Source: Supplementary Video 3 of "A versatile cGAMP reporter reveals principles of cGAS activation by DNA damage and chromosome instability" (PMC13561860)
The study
The authors built a reporter for cGAMP, the molecule made by the DNA sensor cGAS, and use it to follow cGAS activity in single living cells under genotoxic stress. In the reporter, the cGAMP-binding domain of mouse STING sits between mTurquoise2 and YPet; binding of cGAMP raises FRET.

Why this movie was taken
To follow individual cells over time after ionizing radiation. MCF10A cells (non-cancerous human breast epithelium) stably expressing the reporter received 7 Gy of X-rays; the methods say such imaging began immediately after irradiation. Spinning-disk confocal, 20x objective. Two rows, apparently two separate examples. Left, greyscale: nuclei, most likely the SiR-DNA stain described in the methods. Right, purple-to-yellow colour scale: apparently the reporter FRET signal, brighter presumably meaning higher; the panels carry no channel labels. The reporter is mainly cytoplasmic. The clock runs from 00:00 to 44:00 (h:m) over 177 frames, about 15 min per frame. Scale bars 20 µm.

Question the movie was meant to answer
Does the cGAMP reporter signal change in individual cells after irradiation, and if so when and in which cells?

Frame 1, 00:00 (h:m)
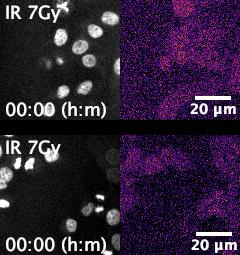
These MCF10A breast epithelial cells carry a DNA alarm that appears quiet at the start. cGAS makes cGAMP from ATP and GTP when it binds accessible double-stranded DNA. Known work shows that nucleosomes hold it inactive on the cell's own chromatin, and that cGAMP normally activates STING, which drives interferon signalling. Here the STING cGAMP-binding domain inside the reporter should report cGAMP as higher FRET. A dose of 7 Gy causes many double-strand breaks. Interphase cells usually halt at checkpoints, while cells already in mitosis largely carry on and can missegregate broken chromosomes. Whether, when and in which cells such damage leads to cGAMP is what the movie will test.

Most nuclei are now smooth, intact ovals in interphase. Several cells were evidently caught dividing: in the lower field, two pairs of compact, facing chromatin masses look like sister sets in anaphase or telophase, and an irregular condensed mass at the top of the upper field is probably mitotic. Two small DNA-positive bodies near the centre of the upper field could be another newborn pair, partly out of focus, or fragments. The reporter is only weakly above background over the cells and serves as the baseline. The one exception is the mitotic cell at the top, a compact disc somewhat brighter than its neighbours; rounding, which thickens its reporter-filled cytoplasm, explains this more simply than cGAMP.

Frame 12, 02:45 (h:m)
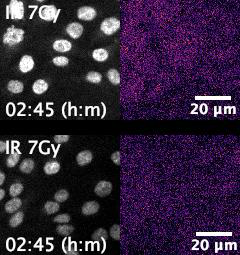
Cells caught in division at irradiation are finishing mitosis, with no clear cGAMP response. In the lower field, the compact sister sets had opened into rounded interphase nuclei by 00:30, and cells then spread into the gap. The two small bodies in the upper field also enlarge into a pair of nuclei, so they were newborn daughters. In each field, one of these newborn nuclei now lies at the field's centre, still small beside most interphase neighbours. No distinct micronuclei are resolved, though fragments below the resolution would be missed.

The condensed cell at the upper edge is slower. Its chromatin stays irregular and compact for more than an hour, then at 01:30 to 01:45 it separates into two masses that become large, deeply lobed nuclei by 02:45. That looks like a delayed division with poor segregation or reassembly, as expected when broken chromosomes go through mitosis, although the field edge and label hide part of it.

That cell's reporter signal fades as it flattens, so rounding probably explained its early brightness. The reporter otherwise stays diffuse, so fresh breaks alone, even in cells that divided with them, have not visibly raised cGAMP.

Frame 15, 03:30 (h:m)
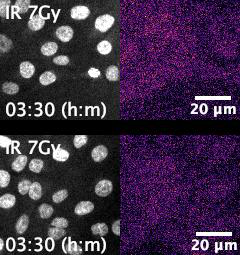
One upper-field cell condenses its chromatin, with no clear rise in its cGAMP signal. Near the right side of that field, an already small, oval nucleus shrinks slightly by 03:15 and is a compact, intensely DNA-stained mass by 03:30. Pyknosis, the collapse of a dying nucleus, is my favoured guess: the nucleus was small beforehand, and 7 Gy should hold most G2 cells out of mitosis. Mitotic entry remains possible until it either fragments or divides.

The lobed nucleus at the field's left edge is still lobed at 03:00 and looks dimmer and smoother at 03:15. Nuclear stain and background change abruptly across both fields at that same step, as a focus change would cause, so this does not show that the nucleus has recovered a normal outline, and it then leaves the field.

Other cells keep migrating with intact nuclei. In the lower field, nuclear stain and diffuse reporter signal rise together at the same step, which fits the focus change better than cGAS activation; no individual cell clearly stands out.

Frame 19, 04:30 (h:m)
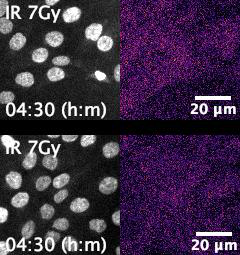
The condensed cell in the upper field is most likely dying. Over this hour its chromatin stays a single, intensely stained mass, growing smaller and more angular, with faint stain tapering from its ends by 04:30. A mitotic cell would be expected to align or separate its chromosomes, although a prolonged arrest can last longer than this, so pyknosis gains support. The mass has not yet broken into apoptotic bodies. Its reporter signal stays as low as the sparsely populated area around it, so the collapsing DNA is not visibly driving cGAMP production; a dying cell may also have lost reporter or the ATP and GTP that cGAS needs.

The surviving cells keep migrating with intact nuclei; in the lower field, two touching nuclei move apart as their cells rearrange. No new mitosis is evident, which fits a G2 checkpoint holding damaged cells, though these fields contain few cells. Reporter signal remains diffuse, so cGAS still appears quiet.

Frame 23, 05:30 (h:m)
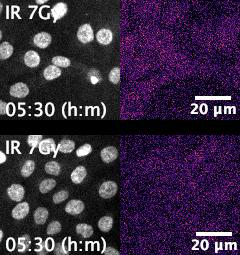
The dying cell in the upper field is now breaking down. Its condensed chromatin shrinks further, and from 05:15 a faint, rounded haze of DNA stain surrounds the bright core. The haze could be residual or leaking nucleic acid, or stain held in a retracted cell body. It has not divided, which further supports pyknosis over mitosis, and the reporter there stays near background, so cGAMP production is not apparent even as its chromatin is dismantled.

A second cell, near the top of the lower field, may be starting to condense: between 05:00 and 05:30 its nucleus becomes smaller and more intensely stained while staying a smooth oval. Early death is my guess because the first dying cell began this way, but prophase or a shift in focus remains possible. A weak reporter patch lies near it at 05:30, too close to the noise to count as a cGAMP rise.

The other cells keep migrating with intact nuclei, and two touching upper nuclei separate.

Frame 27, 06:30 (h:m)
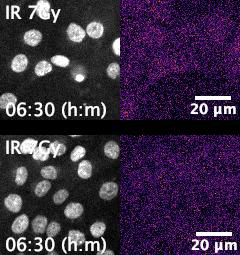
The cell I suspected of early death in the lower field is neither recovering nor collapsing. Its small nucleus stays compact, smooth and intensely stained through 06:30, without the further shrinkage and angular outline that the first dying cell showed within an hour of condensing. A larger, paler nucleus just below it keeps normal chromatin texture. Stable compaction therefore argues against pyknosis but does not settle it; squeezing between crowded neighbours, or a nucleus lying at another height, would look the same.

The true dying cell continues to collapse: its dense chromatin core rounds up beside the faint haze, and neither divides nor breaks into several bodies. The elongated upper nucleus, one of the newborn pair, also becomes brighter and smoother, but stays intact. This could be mechanical compression or focus as easily as early death.

No new mitosis is evident, still consistent with checkpoint arrest. Reporter signal remains diffuse over the cell-covered areas and low around the dying cell, so at six and a half hours neither irradiated interphase cells nor the visible death has clearly raised cGAMP.

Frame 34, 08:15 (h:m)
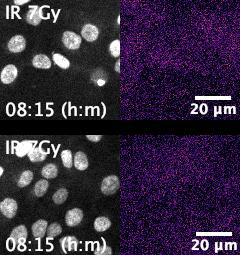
The dying cell in the upper field is now probably shedding fragments while its remains separate from the living cells. Tiny DNA-stained specks appear beside its dense core from 06:45 to 07:30, then a few lie scattered between it and its neighbours by 07:45 to 08:00. They could be small apoptotic fragments, although floating debris is possible. The core and its haze persist, and the distance between the core and the elongated nucleus grows from about 15 to 24 µm as the remains end up over the cell-poor gap. That suggests lost adhesion, though which of the two moved cannot be told because the view follows the elongated nucleus. Reporter signal in that gap stays near background.

The elongated nucleus remains bright but intact for this whole interval, without pyknotic shrinkage, so early death is less likely. In the lower field, the compact nucleus I had suspected of early death comes side by side with its larger neighbour and narrows without shrinking further, which favours squeezing by crowding.

No cell enters mitosis, still consistent with checkpoint arrest. Reporter signal stays diffuse, with no cell standing out: eight hours of damage in interphase cells has not produced a detectable cGAMP rise.

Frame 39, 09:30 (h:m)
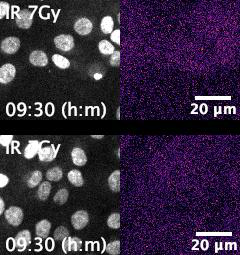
The irradiated epithelial cells are still rearranging in interphase, and their cGAS remains quiet as far as the reporter can show. In the lower field, the narrowed nucleus slides past its partner between 08:15 and 08:45, moves into the space beside the central cluster, and is rounder and less bright by 09:15 to 09:30. That reversal supports mechanical squeezing between neighbours over early death.

In the upper field, several bright, intact nuclei enter from the right side, while most cells already there drift slowly the other way. Reporter signal becomes slightly stronger over this newly crowded region and stays low in the cell-free gap. It forms a broad haze with no cell outline, so more reporter-filled cytoplasm is a likelier explanation than cGAMP production in one cell.

The dying cell's dense core persists, slightly lobed, beside its faint haze, and its neighbours have not visibly engulfed it. No cell enters mitosis, so prolonged checkpoint arrest remains the probable explanation.

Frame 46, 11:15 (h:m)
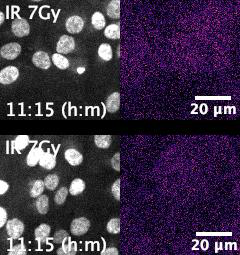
The irradiated cells remain alive in interphase with no detectable cGAS response, while the dead cell's remains move back toward living neighbours. In the upper field, the dense chromatin core travels from the cell-free gap toward the elongated, bright nucleus, and its surrounding haze fades by 11:15, probably as residual DNA or stain disperses. A neighbour could be capturing the remains, but without a membrane marker this cannot be told from passive drift. Its movement also weakens my earlier picture of it being left behind in the gap, which a living cell is now entering from the right edge.

In the lower field, one nucleus beside the central cluster becomes rounder and brighter from about 10:00 onward, and a cluster nucleus next to it narrows. Both stay intact, and earlier reversals favour crowding or focus over death. No cell enters mitosis. Reporter signal still follows cell cover as a broad haze, including near the dead core, so no cell shows a convincing cGAMP rise at eleven hours.

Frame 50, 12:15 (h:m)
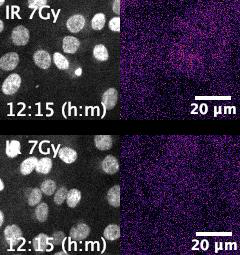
A local reporter signal may now be emerging in the upper field, the first candidate cGAMP rise in several hours. From 11:45 to 12:15 it gathers into a weak patch around the elongated, bright nucleus and the dead core beside it, instead of only following cell cover. That nucleus is one of the pair born from the mitosis under way at 00:00. A cell that divides with freshly broken chromosomes can leave DNA outside its nucleus, and in this cell line the interferon response to DNA damage was found to require passage through mitosis [PMC9894866], so a delayed response to its own missegregated DNA is one guess. Uptake of cGAMP, or sensing of DNA from captured remains, are others. Rounding or overlapping cytoplasm could equally brighten this spot, and without cell outlines I cannot assign it to one cell. The nucleus is intact, with no resolved micronucleus.

The dead core stays close to that nucleus with a faint DNA-stained haze between them, so attachment or capture gains a little support over free drift, but engulfment is not shown.

In the lower field, the round, bright nucleus moves against the cluster, elongates and dims, again pointing to crowding and focus, not death. Its reporter signal stays diffuse. No cell enters mitosis.

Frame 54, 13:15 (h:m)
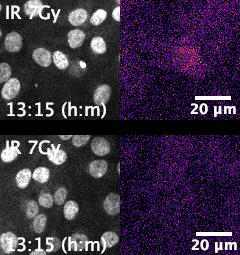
One cell, or a tight spot beside the dead core, now stands out: the upper-field patch is stronger and more compact at each step from 12:30 to 13:15, so the candidate rise is no longer just noise. It is about one cell wide and covers the elongated nucleus and the space between it and the core, brightest just beside that nucleus, as expected for that cell's cytoplasm. Such a gradual build-up would fit cGAS making cGAMP faster than it is degraded or exported. The nearby core makes captured DNA a tempting trigger, but that is a guess. Retraction or rounding, which thickens the reporter-filled cytoplasm, remains a serious alternative. The nucleus stays intact, with no mitosis or resolved micronucleus, and neighbours do not brighten, so cGAMP sharing is not evident.

The haze beside the dense core grows rounder, probably the dead cell's body, or a weakly stained, out-of-focus nucleus.

In the lower field, the cluster loosens and its signal stays diffuse; no cell divides.

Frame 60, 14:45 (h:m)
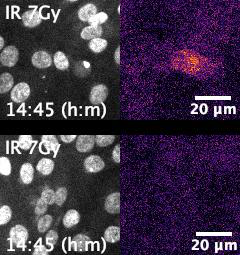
One cell in the upper field is very likely building up cGAMP. The reporter signal around the elongated nucleus and the dead core strengthens through 14:15 and remains high to 14:45. It also lengthens, tapering past the core instead of becoming rounder. That shape resembles a spread cell's cytoplasm, so rounding now explains the rise less well, although thicker or overlapping cytoplasm is not excluded. Activated cGAS making cGAMP faster than it is lost would fit a build-up over two to three hours.

The signal is strongest between the nucleus and the dead remains and reaches beyond them, so the same cell may be wrapping around or ingesting them. DNA from an engulfed corpse is a plausible trigger, but remains a guess. The nucleus stays intact, without a visible micronucleus, and nearby cells show no comparable rise.

In the lower field, cluster nuclei draw together, and one nearby nucleus carries a small bright spot at its edge, perhaps dense chromatin or an overlapping micronucleus. Its reporter stays low. No cell divides.

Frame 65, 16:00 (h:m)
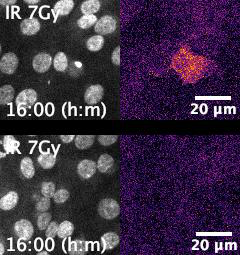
The upper-field cell sustains its presumed cGAMP rise, and the signal now outlines one cell more clearly. Between 15:15 and 16:00 the FRET signal fills in evenly as an angular, sharp-edged patch about 20 µm across, as expected for a small molecule diffusing through one cytoplasm. The patch also loses its taper past the corpse and shortens slightly, so retraction and thicker cytoplasm could contribute to its brightness.

The dead core and its haze come about 2 to 3 µm closer to the elongated nucleus and stay within the bright outline. That gives modest support to attachment or engulfment over free drift, though it cannot show whether captured DNA activates cGAS. A weak streak extends beneath the round neighbouring nucleus by 16:00, perhaps a thin process, but neighbours do not brighten overall.

In the lower field, the nuclear-edge spot travels with its nucleus and dims as that nucleus rounds, favouring dense chromatin over a micronucleus. A faint DNA-stained body beside the cluster could be a micronucleus or an out-of-focus remnant. Reporter there stays low, and no cell divides.

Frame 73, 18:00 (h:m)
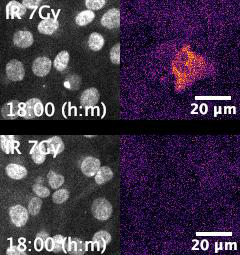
The upper-field cell sustains its presumed cGAMP pool, and the reporter now ties it more firmly to the elongated nucleus. From about 17:00 a dimmer oval within the bright patch matches that nucleus, as expected for a mainly cytoplasmic sensor. The cell reshapes continually, retracting one corner and extending another while its signal stays high, so simple retraction explains the rise less well.

The dead core swings around the rim of its haze, from one side to the other, travelling roughly 10 µm, and stays within the bright outline as a corner of that cytoplasm extends past it. Such movement suits a corpse carried on or inside the cell, but engulfment remains unproven. The haze is now a smooth, nucleus-sized disc lying partly outside the brightest region, so a weakly stained or out-of-focus nucleus gains support. Faint signal beside the round neighbour is too weak to show cGAMP transfer.

In the lower field, the faint DNA-stained body travels with the cluster, favouring a micronucleus or an out-of-focus nucleus over free debris. Reporter there stays low, and no cell divides.

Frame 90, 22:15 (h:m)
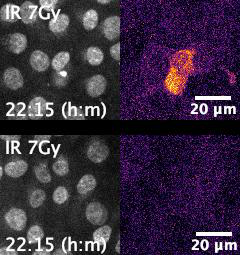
The upper-field cell keeps its presumed cGAMP pool for another four hours while it remodels, so sustained synthesis outpacing loss fits better than a brief pulse. It changes from a triangle with thin side extensions around 20:00 to a narrow, two-part shape. The lower part is now brightest, possibly because cytoplasm thickens there, so higher cGAMP is not required. A dim oval still marks the nucleus above.

The dead core circles the nucleus and haze, never leaving this cell's vicinity, which further supports attachment or engulfment. The haze now overlaps the bright lobe without a matching reporter-poor oval, so my suggestion that it is a nucleus loses support.

As the cell withdraws its extension, a separate signal remains near the right edge and becomes compact by 22:15. No nucleus coincides with it; a detached cytoplasmic fragment is my guess, though another cell's edge is possible.

In the lower field, the touching pair separates, and the faint body merges into its neighbour's outline, weakening the micronucleus reading. Reporter there stays low; no cell divides.

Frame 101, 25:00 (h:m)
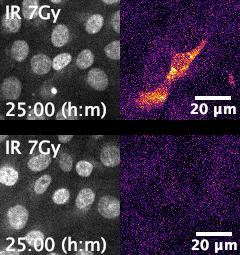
The upper-field cell keeps its presumed cGAMP pool while stretching to roughly twice its length, from about 27 to 54 µm. From 22:45 it extends a tapering process away from the corpse, while its other end spreads out from about 24:00 as a broad lobe with no nucleus visible in it. By 25:00 only a thin neck joins that lobe to the cell body. The FRET signal stays high in both parts even as the cytoplasm narrows, so rounding or thickening now explains the rise poorly and cGAS output still seems to match loss. The lobe could be a trailing end or a separating fragment; this frame cannot decide.

The dead core and haze follow the withdrawing lobe, but the core now sits at or just outside its edge. That favours a corpse attached to the surface and weakens my engulfment reading. The compact signal near the right edge persists without a nucleus, supporting a detached fragment.

In the lower field, intact nuclei keep rearranging, none divide and reporter stays low.

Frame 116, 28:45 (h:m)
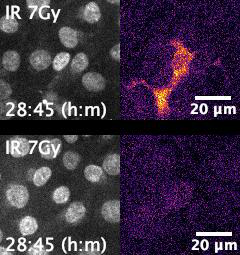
The upper-field cell holds its presumed cGAMP pool while reversing its earlier stretch. The process pointing away from the corpse withdraws by about 27:00, and the nucleus-free lobe compacts, then sends out a new thin process by 28:00. FRET stays high throughout. The neck to the cell body persists, so the lobe now looks more like a motile part of the cell than a separating fragment. The dead core again overlaps the lobe and is still a compact sphere, so contact persists but engulfment remains unproven. The weaker, nucleus-free signal near the right edge thins into an arc, then shrinks to a spot several micrometres nearer this cell; it could be a mobile fragment or another cell's process.

A second candidate rise is emerging in the lower field. From about 27:30 a weak reporter patch gathers around the small central nucleus and is roughly one cell wide by 28:45. This nucleus too comes from a division under way at 00:00: it is one daughter of the anaphase pair on that field's right side. It is intact, with no resolved micronucleus or adjacent corpse. The first responder began similarly, but thicker cytoplasm remains possible. No cell divides.

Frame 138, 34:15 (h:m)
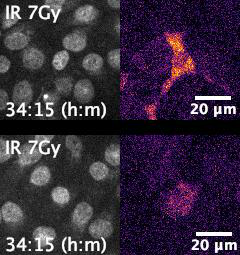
A second cell is now probably accumulating cGAMP. In the lower field, the reporter patch over the small central nucleus strengthens steadily, and by 34:15 it is a compact area roughly one cell wide, still dimmer than the first responder. Its nucleus stays intact, with no micronucleus or corpse nearby, so corpse DNA is not evidently required. Like the first responder, this cell was born from a mitosis under way when imaging began, so unresolved DNA missegregated in that division is my leading guess; contraction could contribute.

In the upper field, a cell at the left edge enters mitosis, showing condensed chromosomes from 29:45, two separating sets at 30:30 and two nuclei by 31:15. At least one cell has therefore passed the checkpoint by about 30 hours, and division itself is still possible.

The first responder keeps its high signal while changing shape. Its neck thins from 30:30, and by 34:15 a gap of several micrometres separates the lobe, so fragmentation regains support, though an unresolved thread may remain. The dead core stays near the retracting tip. The weak arc nearly meets this cell by 33:15, favouring a thin process over a detached fragment. Another patch appears at the left edge from about 31:00; it may be a third responder cut off by the edge, or the end of the process this lobe sent that way.

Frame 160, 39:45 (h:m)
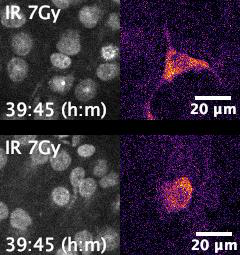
The lower-field responder is still building up cGAMP while more irradiated cells enter mitosis. Its reporter signal climbs steadily, clearly brighter from 38:00, while the patch stays about 18 µm across, so contraction explains the rise less well. A dimmer oval matches its intact nucleus, tying the signal to this cell.

Near the right edge of that field, a neighbour divides in three. Its chromosomes are condensed at 36:15, form a three-armed plate at 36:45, and separate into three masses at 37:00; small nuclei then form there by 38:00. The plate comes from a single mitotic cell, so this is a tripolar division, perhaps after checkpoint escape with extra centrosomes, and its daughters should be aneuploid. Another cell, at the right edge of the upper field, has condensed, spiky chromatin by 39:15 to 39:45, probably prometaphase. Neither shows a reporter rise, so mitosis alone gives no immediate cGAMP response.

The first responder stays bright as its neck reappears by 36:00 to 37:00 and joins the lobe, so my fragmentation reading looks wrong. Its side process also meets the weak arc. The dead core now overlies a dim neighbouring nucleus, outside the brightest cytoplasm, further weakening engulfment by this cell.

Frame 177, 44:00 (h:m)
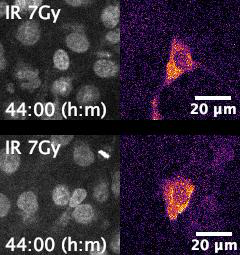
Both responders keep their presumed cGAMP pools to the end while more damaged cells attempt division. The lower cell's reporter signal becomes as strong as the upper one's, and stays high as its cytoplasm elongates, then spreads into a wedge about 24 µm long around the intact nucleus. That makes contraction an unlikely cause. The upper cell stays bright with a distinct dim nucleus as its neck thins and reappears.

In the upper field, a cell on the left has scattered, condensed chromosomes by 41:15 and no resolved anaphase. It decondenses from 42:30 into a lobed nucleus with a small separate body, probably a micronucleus after failed segregation. Its reporter remains low, though a delayed rise would fall beyond this movie. A lower-field cell forms a metaphase plate at 44:00; the faint reporter patch over it probably reflects rounding.

So cGAMP appears to rise late and gradually in two clearly resolved cells. Both descend from cells that were separating their chromosomes when imaging began, and neither divided again before its rise. A mitosis carried through with fresh breaks is therefore a plausible common history, but the activating DNA remains unidentified.

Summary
CGAS makes cGAMP when it senses accessible DNA, and the cGAMP raises FRET in the mainly cytoplasmic reporter. After 7 Gy, cells dividing at 00:00 left mitosis within hours, one of them late and with lobed nuclei, while interphase nuclei mostly stayed intact and reporter signal stayed diffuse. One upper-field cell condensed its chromatin from 03:30 and died with little reporter signal. Beside its remains, a patch emerged around 12:00, rose most steeply over the next three hours, and stayed high to 44:00 while the cell changed shape. A lower-field cell began rising around 27:30 to 28:45 and climbed more slowly, reaching half its final level near 37:00. Sustained synthesis outpacing loss could explain both. After the initial divisions, no clear mitosis was seen until 29:45, consistent with checkpoint arrest; later divisions included one two-way, one tripolar and one apparently failed, none followed by a visible rise in the time left.

Both responders can be followed back, frame by frame, to one daughter of a pair of sister chromatin sets separating at 00:00. Each field is kept centred on its responding nucleus, so some "migration" I described is relative motion.

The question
Partly. Reporter signal clearly rises in individual cells: low at 00:00 and 06:30, patchy in the upper cell at 13:15, and strong there by 22:15, when the lower cell is still dark; both are bright at 44:00. Onset is therefore delayed and differs by roughly 16 hours. Both responders are interphase cells with intact nuclei while rising, and both were born of a mitosis in progress at or just after irradiation; most neighbours stay low. That history fits work in this cell line, where the interferon response to DNA damage depended on mitotic progression and on cGAS [PMC9894866]. However, the movie shows neither a donor channel nor a FRET ratio, so increased reporter abundance could contribute, although shape change alone is unlikely. Without unirradiated or cGAS-deficient cells, it cannot establish radiation or cGAS as the cause. Two chosen examples cannot give a responding fraction, or show that dividing cells respond more often than others.

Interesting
First, both responders passed through anaphase or telophase with fresh breaks, yet responded 12 and about 28 hours later. DNA missegregated then may become accessible only when an enclosing envelope ruptures. Confidence in the lineage is high, in the mechanism low: no micronucleus is resolved beside either nucleus before its rise, the sisters cannot be followed to the time of the response, and in the paper's Supplementary Video 4 a cGAS-positive body persists for over 27 hours without a visible reporter rise. In another cell line, radiation activated STING independently of micronuclei [PMC10837050]. Uncropped tracking of both sisters with markers for cGAS and for envelope rupture would test this.

Second, the upper rise began beside a corpse, suggesting sensing of captured DNA. Confidence is low: the core later left the bright cytoplasm, and the lower responder had no visible corpse. Adding labelled dead cells, with a membrane marker and with cGAS knocked out in either the corpses or the recipients, would test this and separate corpse-derived cGAMP from new synthesis.

Third, high signal stays within one cell's outline for up to 30 hours. In Supplementary Videos 1 and 2, DNA-transfected cells of this line instead form bright patches that spread over many cells, so transfer may be possible but diluted below detection here, where output is probably smaller. Confidence in confinement of visible signal is high, in absent transfer low; a patch at the left edge around 31:00 to 35:00 has an unclear owner. Mixing cGAMP-producing cells with cGAS-deficient reporter cells, with and without gap-junction or export inhibitors, would test it.

